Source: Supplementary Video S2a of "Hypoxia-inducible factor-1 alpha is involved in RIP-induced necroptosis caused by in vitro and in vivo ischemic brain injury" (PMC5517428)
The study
The authors use oxygen-glucose deprivation (OGD) followed by reoxygenation in mouse hippocampal neuronal HT-22 cells, and middle cerebral artery occlusion in mice, as models of ischemic stroke, and study the kinds of cell death involved.

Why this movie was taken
It is the control for the reoxygenation phase, used in choosing a reoxygenation time. These HT-22 cells were not exposed to OGD and were kept in ordinary DMEM; a companion movie shows cells after OGD. Label-free digital holographic microscopy (HoloMonitor M4, 633 nm laser, 37 °C, 5% CO2) records 3D cell structure. The single panel is a tilted 3D view. Colour is not a fluorescent marker: the printed bar runs from 0.76 µm (black/dark red) to 4.01 µm (yellow) and appears to give cell height. The horizontal scale runs from 0 to 215.5 µm. The methods give 20 min between images; the phase is described as 12 h, but the file has 30 frames and no clock, so its exact timing is unsure.

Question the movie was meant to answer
How do the number, shape and arrangement of HT-22 cells behave over time without OGD, as a reference for cells in reoxygenation?

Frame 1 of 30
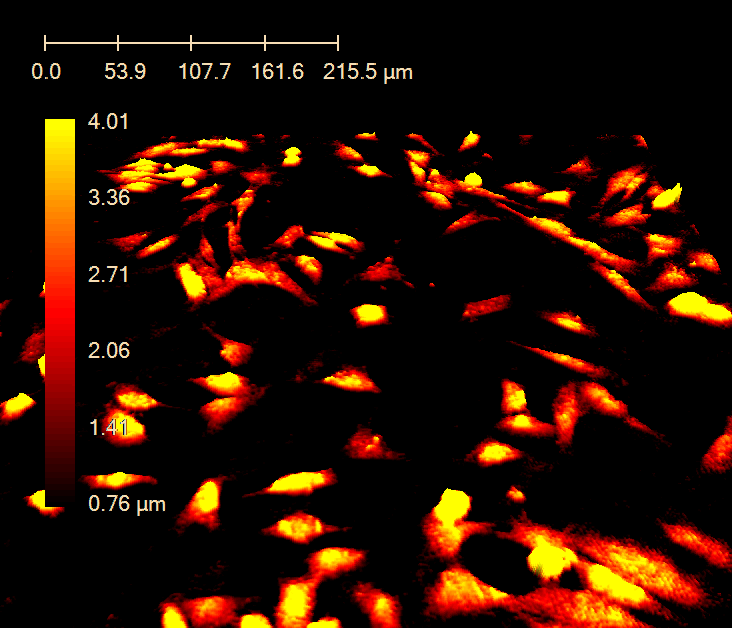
HT-22 cells are an immortalised mouse hippocampal line that keeps dividing, so an unstressed culture should crawl, touch neighbours, divide and gradually fill its substrate. Each cell holds its shape through integrin adhesions and an actin-microtubule cytoskeleton, and keeps its volume through ATP-driven ion pumps. OGD starves these processes of energy, and reoxygenation adds oxidative stress. These cells, never deprived, show what growth, movement and background death look like without that insult. Contrast comes from the phase delay of light passing through each cell, so apparent height reflects both thickness and how dense the contents are.

At the start the culture is subconfluent and mostly well attached. Most cells are spindle-shaped or polygonal, with a body thickest in the middle, probably over the nucleus, thinning into tapered processes. Some stand alone with bare substrate around them, while others have joined into aligned strands and a broad, spread group nearest the viewer, so there is both room to grow and cell-cell contact. A few compact, tall cells reach the top of the height scale, including one on the spread group. They could be rounding for mitosis, loosely attached or dying; only their later behaviour can separate these, and one frame cannot show movement or division.

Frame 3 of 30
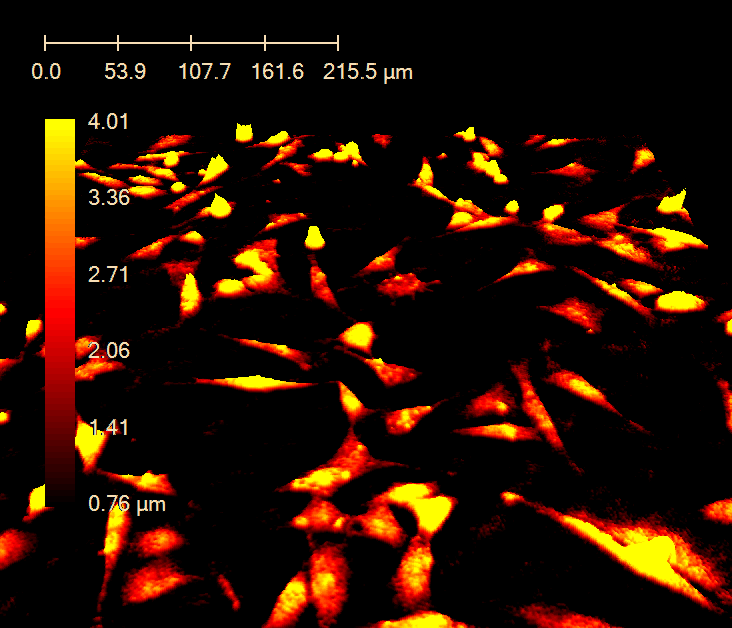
The HT-22 cells are actively crawling and remodelling their adhesions, as energy-replete cells should. Near the centre, a polygonal cell has drawn out into a long, thin spindle, and its neighbour has extended tapered ends. Other cells have shifted and made thin-process contacts, while the broad foreground group has loosened. Probably actin-driven protrusion, new integrin adhesions and myosin-powered retraction of the rear drive this. Some shifts look like tens of micrometres, fast for two 20 min steps, so the true interval may be longer.

The tall cells from the start are beginning to separate into possible fates. Where one sat on the spread group, a thick, elongated cell with a long process now lies, which argues against death if it is the same cell. Beside it, another compact cell has given way to two adjoining tall bodies, consistent with division, although a neighbour moving in could look the same. More compact, tall cells have appeared farther back; their fate is still open. There is no sign of widespread cell loss.

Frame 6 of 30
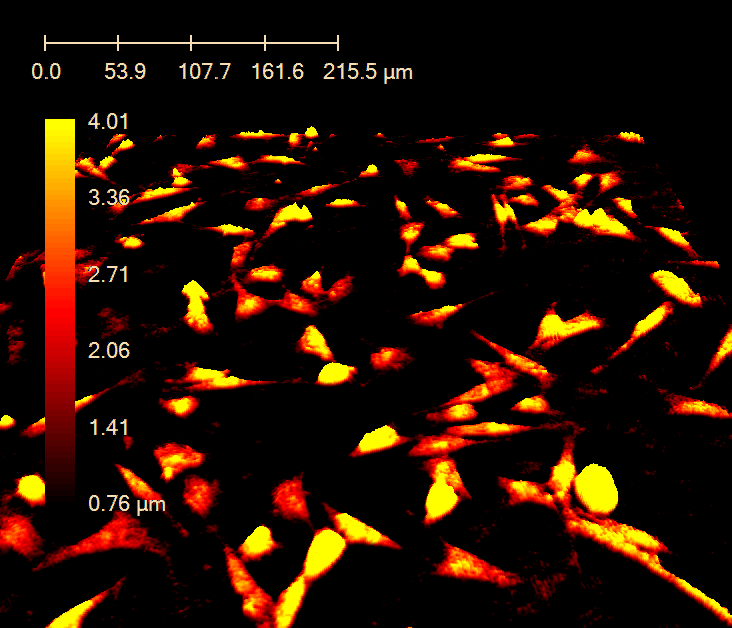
The HT-22 cells keep exchanging neighbours. The broad group nearest the viewer has come apart into separate spindles and compact cells, while cells behind it have gathered into a loose, roughly parallel array, partly filling bare substrate. These cells probably adhere weakly to one another, so protrusion and rear retraction can break one contact and make another, and elongated cells tend to align where they meet.

Rounding is now more conspicuous. Several smooth, tall cells appeared among the spread ones, and a large, nearly oval one stands beside the long foreground spindle, where a broad, thin neighbour has largely disappeared. That neighbour may have rounded up, as cells do for mitosis when they loosen adhesions and stiffen their cortex, but detachment would look similar. Another rounded cell in the array was brief, with lower cells now nearby, which fits respreading or division. Where the earlier tall pair lay, one tall, compact cell has kept nearly the same place since frame 4, and no second respread partner can be identified, so their division remains unproven. Population-wide loss is not evident.

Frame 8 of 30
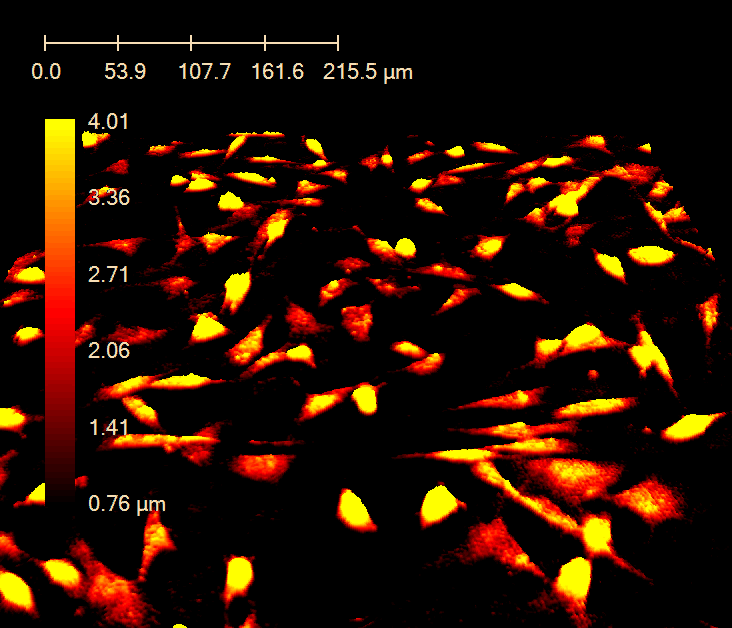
The HT-22 cells are now polarising along a shared axis. In the array, crossed and polygonal cells have been replaced by several slender spindles lying nearly parallel, tapered at both ends. Probably contact guides this: each cell suppresses protrusion against its flanks and extends it at its free ends, so neighbours slide into register.

Adhesion is also being reversed locally. In the foreground, a spindle has pulled in its ends and thickened into a compact cell. Its tall neighbour has stayed compact throughout, still pointed at one end, which suggests residual attachment rather than classic mitotic rounding.

The large oval cell is no longer recognisable. Two broad, low cells and two tall, process-bearing cells now occupy its surroundings. Either pair could include its daughters, or it may have respread among neighbours, so division is plausible but unproven. Nothing indicates widespread collapse; bare foreground could simply reflect cells crawling out of view.

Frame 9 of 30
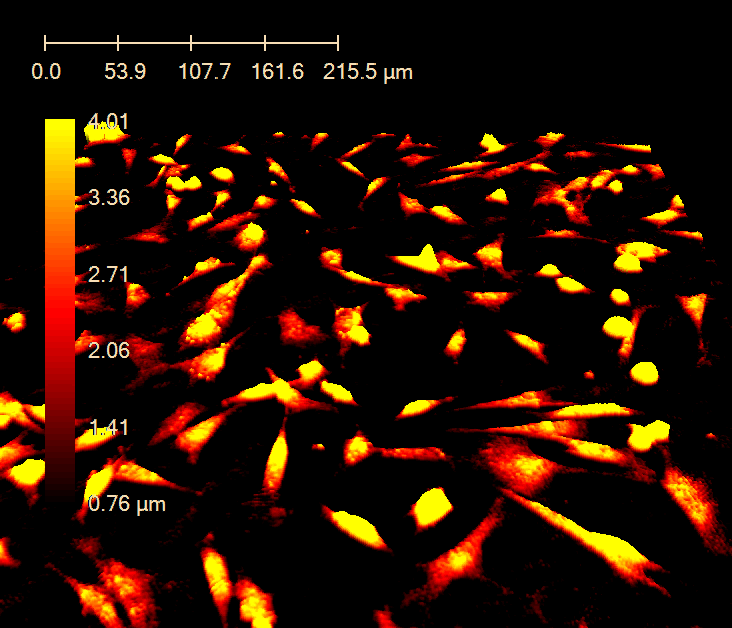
Many HT-22 cells are remaking their attachments while the aligned spindles hold their positions. Most of the array keeps its shared axis, so the alignment outlasts one interval, as contact guidance would predict. Below it, a thin spindle and a compact tall cell have been replaced by one long cell with a thick body and a forked end. The compact cell may have respread, its splayed end probably an actin-driven front, but overlap or replacement cannot be excluded.

The compact foreground cell that had apparently pulled in its ends is tapered again, which suggests reversible contraction rather than early death. Its neighbour remains tall and angular.

Several smooth, tall cells now lie beyond the array's far end, where process-bearing cells stood. One tall body is two-lobed, which fits late cytokinesis, but two touching cells would look the same. Clustered rounding could be mitotic or weakened adhesion; respreading or paired daughters would favour mitosis. Spread cells still dominate, without general collapse.

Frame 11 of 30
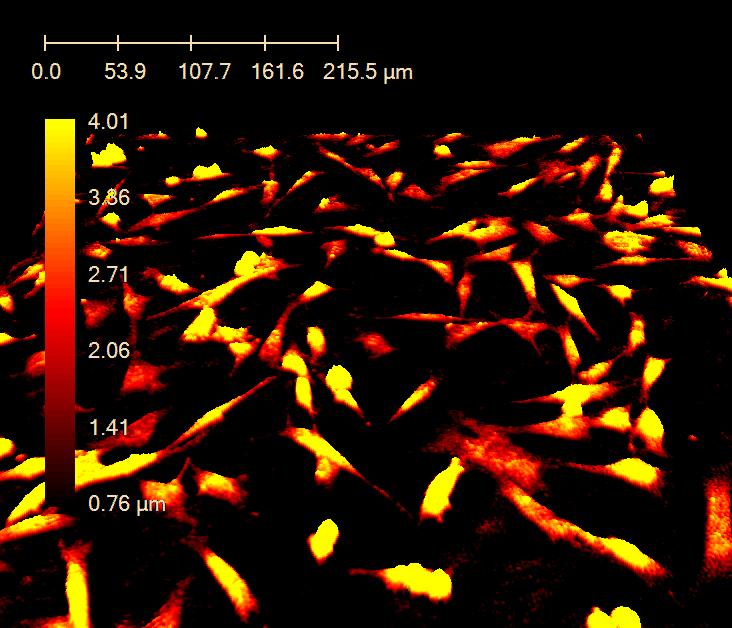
The rounded HT-22 cells mostly seem to be respreading, which favours reversible rounding, probably including mitosis, over death. Beyond the array's far end, the cluster of smooth, tall cells has given way to tapered, process-bearing cells that touch one another. The two-lobed body there has been replaced by two adjoining cells with attached edges. This strengthens the case for completed division, although neighbours crawling in could also explain it. In the near foreground, a rounded cell was followed by a tall, two-lobed one, another candidate for cytokinesis.

The parallel array has partly broken up into shorter, thicker cells, so its alignment was temporary. Meanwhile, long cells at the opposite flank have joined into a new strand, suggesting that local contacts guide cells without locking them together. Farther back, spindles now form a looser network and bare substrate looks reduced. That may reflect proliferation, but cells spreading or entering the view would also reduce it.

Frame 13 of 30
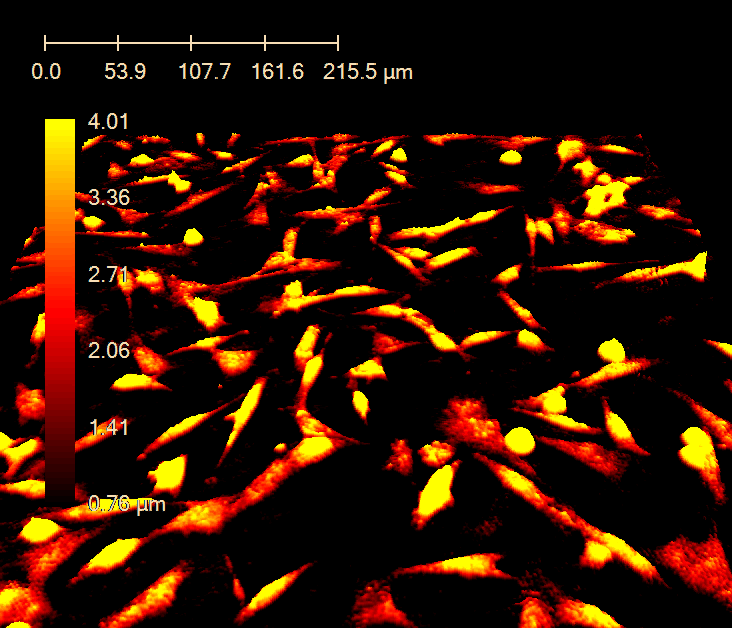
Another division candidate has appeared, though which cells are its daughters is uncertain. Near the centre, a tall, rounded HT-22 cell was followed in frame 12 by a body pinched into two lobes, the order expected of cytokinesis, in which an actomyosin ring splits the cell and the daughters rebuild their adhesions. Two pairs now lie about equally near: a polygonal cell with a tapered one, and two low, lumpy bodies beside the tall, angular cell. In other cultured cells, fresh daughters often bleb as they respread, which would suit the lumpy pair, but retracted cells or early damage could look the same. New smooth, nearly spherical cells, one beside the broad, thin foreground cell, and another two-lobed body at the flank suggest that others are probably entering or leaving mitosis.

Spread cells are still rearranging. The strand at the opposite flank broke up and a different end-to-end chain replaced it, while two short neighbours stretched into slender parallel spindles. The broad, thin cell has contracted. The tall, angular cell has stayed attached and compact, so tallness alone does not signal death. General cell loss is still not evident.

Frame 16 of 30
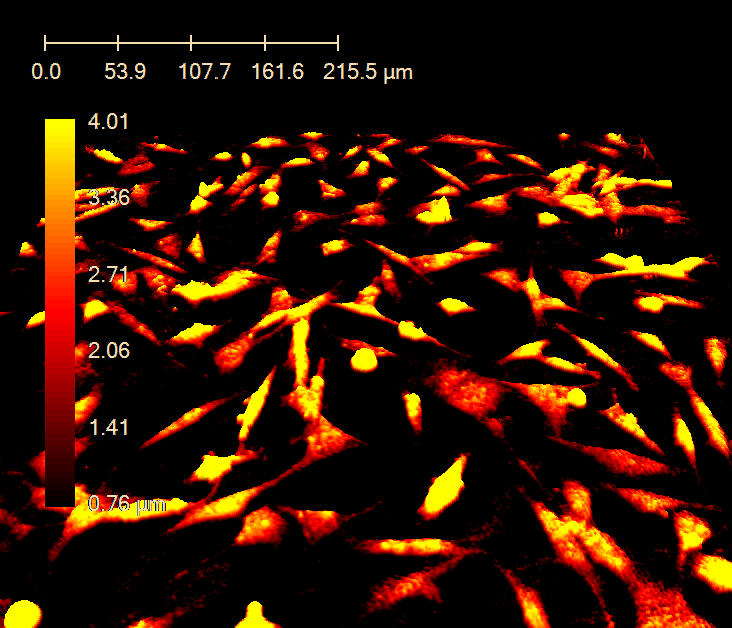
The HT-22 cells are still moving through cycles of rounding and respreading, and recovery again outweighs loss. The spherical cell beside the broad, thin cell gave way to two small, tapered bodies touching each other, as expected if cytokinesis had just ended. Near the two-lobed flank body, a compact, tall cell flattened, then stretched into a low spindle. It is probably a daughter rebuilding integrin adhesions, though its parentage is uncertain.

The small lumpy bodies have gone without visible fragments, so early damage is unsupported, not excluded. The tall, angular cell has hardly moved and remains tapered, showing that attachment persists.

In the foreground, a long strand has contracted into thicker, crossing cells. Near the centre, a sphere has stayed round for more than one frame close to where the polygonal and tapered cells lay. If it is one of them, that pair is less likely to be the daughters of the earlier two-lobed body, since a new daughter should not re-enter mitosis so soon. Bare foreground at one side has grown, probably through emigration, so filling is not steady.

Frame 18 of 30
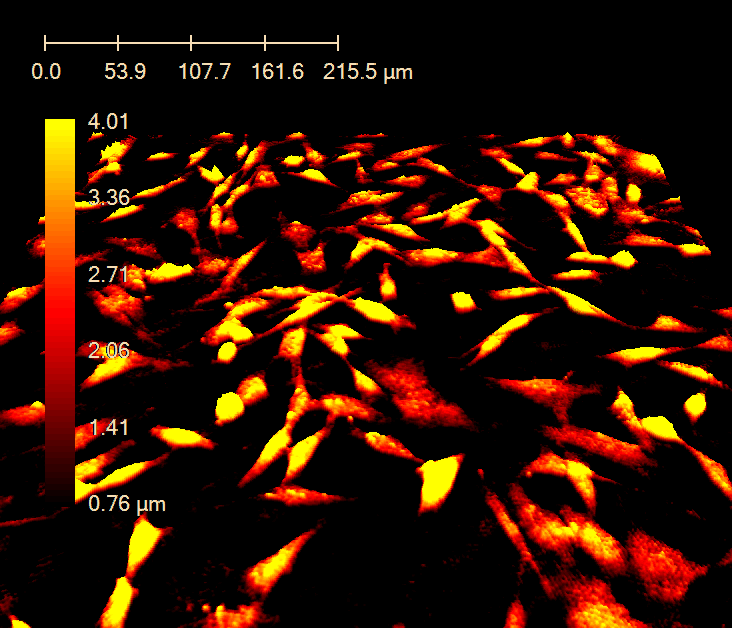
Most of the rounding here still reverses. The HT-22 sphere near the centre, which had stayed round for more than one frame, is gone, and tapered, attached cells now lie around its former place. It probably respread or divided, and dying is less likely because no shrunken remnant is visible. Whether it was one of the earlier presumed daughters remains unresolved. New compact, smooth cells have appeared beside the central chain, so rounding continues, without general collapse.

The cells are also rebuilding contacts. A foreground cell whose long process reached the chain shortened into a spindle, and two parallel spindles now meet the chain's branching end, probably through myosin-driven retraction and renewed protrusion. A tapered neighbour reached the tall, angular cell and stayed close to it; that cell broadened at one end but hardly moved, so it remains attached and responsive.

The broad, thin cell has elongated. The central foreground has emptied, probably by migration. A small beaded cell at its edge may be blebbing or respreading.

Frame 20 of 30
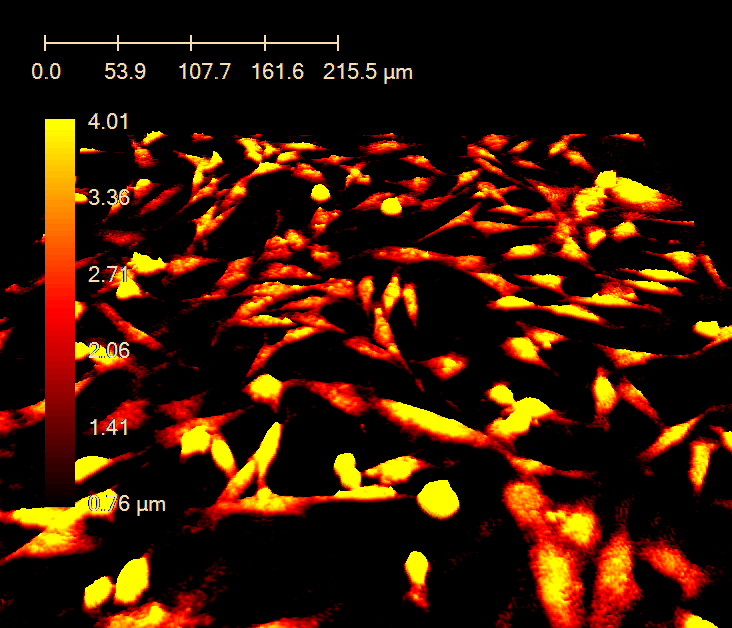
The tall, angular HT-22 cell has finally rounded. It stayed tapered through frame 19, then lost its point and became a large, smooth sphere in nearly the same place. Losing its last attachments while its cortex tightens fits mitotic entry, though detachment or early death could look the same. Paired daughters would decide it.

Behind it, two equal, touching spheres appeared in frame 19, and tall cells that are partly spread but still clustered now occupy that area. This is another good candidate for cytokinesis followed by re-adhesion, although a neighbour may have joined them.

The broad, thin cell was probably replaced by, or drew itself into, a thick spindle within a new chain, as actomyosin contraction would produce. Near the centre, slender cells have formed parallel bundles again, so alignment re-forms readily. The beaded foreground cell has given way to a low, spread one, which favours respreading over lethal blebbing. Tall cells are now more numerous, without visible fragments or general collapse.

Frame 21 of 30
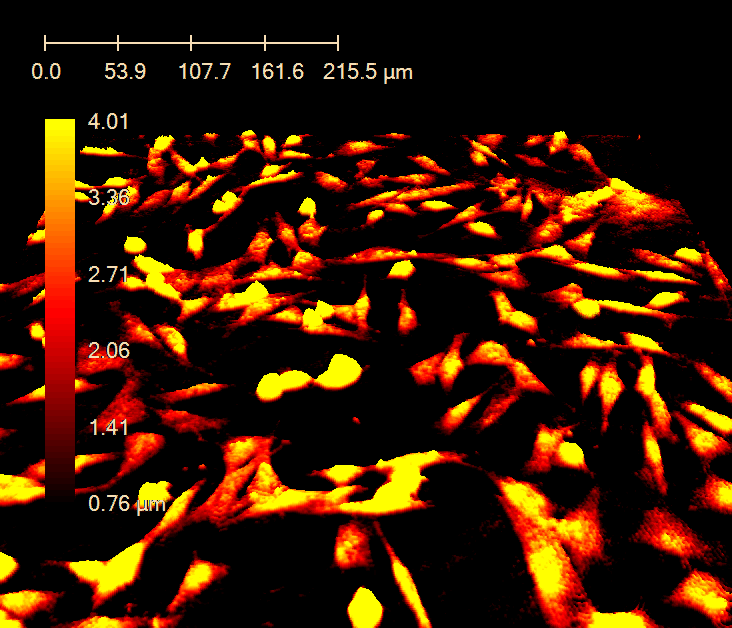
The large HT-22 sphere has left its place, which is now bare. About one cell width away, a thick, irregular body with attached arms joins the foreground chain, and no shrunken remnant lies nearby. The sphere has probably re-adhered and become part of this body, as integrin contacts and actin protrusions could rebuild such an edge, but the body may combine several cells. No clear daughter pair is visible, so mitotic entry remains unproven.

The paired compact cells in the near foreground have given way to tapered, process-bearing cells, which fits daughters respreading after cytokinesis, though neighbours could have replaced them. Behind the chain, smooth, tall, touching bodies now lie where a rounded cell and a lower spread cell had been. They could be dividing or contracted neighbours.

The thick spindle bridging toward the chain's far end is gone, and shorter, lower tapered cells occupy that region, so this link was temporary. Rounding and spreading still occur side by side, without population-wide collapse. So many changed positions in one step make individual identities uncertain.

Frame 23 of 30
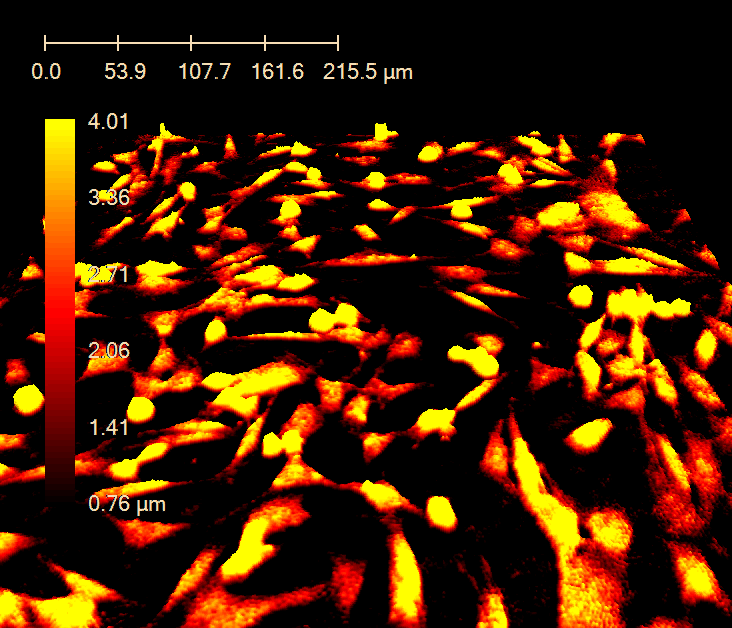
The HT-22 cells give another good division candidate. Between the centre and the far flank, among spread cells, an isolated smooth sphere appeared in frame 22, and a bent, two-lobed body now occupies nearly the same spot. Mitotic rounding followed by actomyosin-driven furrowing would produce this order, although two contacting cells remain possible until daughters spread.

Behind the former foreground chain, the touching tall bodies gathered into one peaked mass, then gave way to elongated, tapered cells with low edges. They probably rebuilt adhesions, making death unlikely. The chain itself broke. Beside the place where the large sphere had stood, a tall, elongated body narrowed in the middle in frame 22, and two compact bodies now lie on either side of it, each showing a little over half the sphere's tall area. This would suit a late division of that sphere, but other cells had joined the thick body in between, so they may simply be neighbours parting.

Parallel cells at the far flank have gathered around a tall ridge, probably by contraction and crowding. Spheres and pairs are numerous, consistent with proliferation, yet the broad near-flank group persists, and there is no general collapse.

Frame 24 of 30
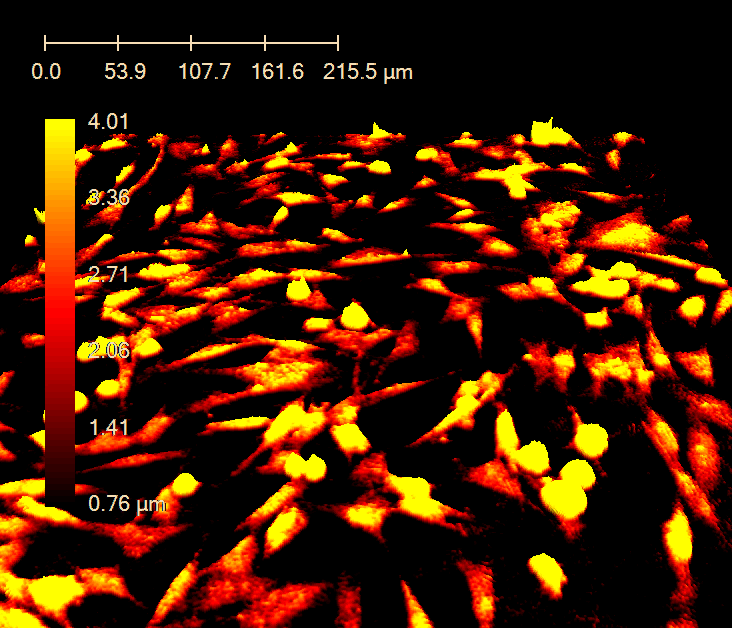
The near-flank HT-22 cells have rounded together, the clearest local burst of rounding so far. The long, thick spindle and the broad group it lay on, still intact in frame 23, are largely gone. Several large, smooth spheres now lie around that area, two of them touching, while an oval cell just behind has become nearly spherical almost in place. Low, tapered edges still show beside some spheres, suggesting residual attachment. Their full size and smooth outline favour mitotic rounding over shrinkage and fragmentation, but shared loss of adhesion is possible, and the touching pair could be daughters or neighbours.

Elsewhere rounding reversed. Near the bent, two-lobed body's former place lies a tapered, lumpy, attached group, which fits daughters respreading after cytokinesis, although nearby spindles may have merged into it. The tall ridge at the far flank has given way to lower, spread cells, so that contraction was temporary. Without widespread fragments or collapse, this still looks like turnover of adhesion and probably division.

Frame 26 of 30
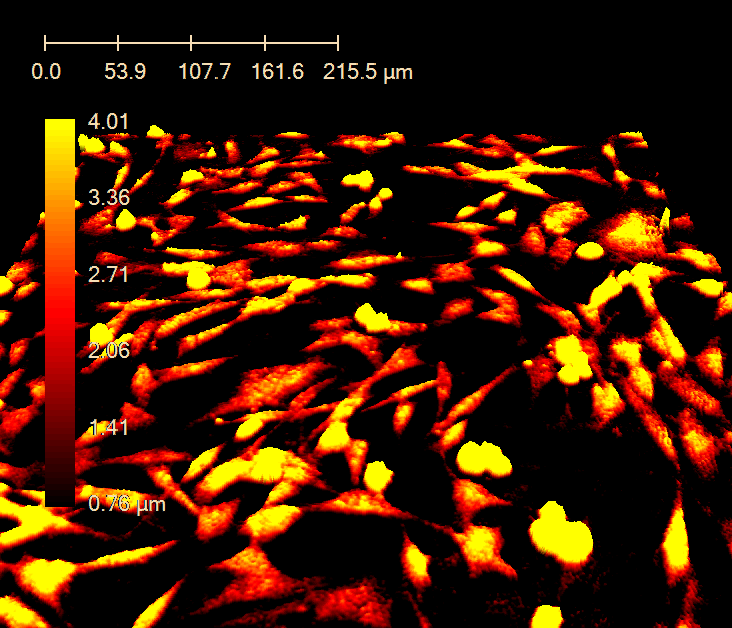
The near-flank HT-22 rounding is resolving cell by cell, as division would predict better than a shared loss of adhesion. One sphere first regained tapered processes at both ends, so its integrin contacts had not been lost for good. Another stayed round through frame 25; close to its former place there is now a two-lobed body of nearly equal halves, as an actomyosin ring would produce, though the oval cell beside it may have joined. Nearer the centre, an isolated sphere also held its position, then became two-lobed almost in place, a cleaner division candidate.

The touching pair from frame 24 has stayed rounded and is now a larger, three-lobed mass surrounded by bare substrate. That weakens the daughter reading, since daughters should be respreading. One of two neighbours may be dividing, a third cell may have joined, or the group may be poorly attached and damaged.

Elsewhere, spindles still align and a branched link has formed among tall flank cells, so adhesion across the culture persists.

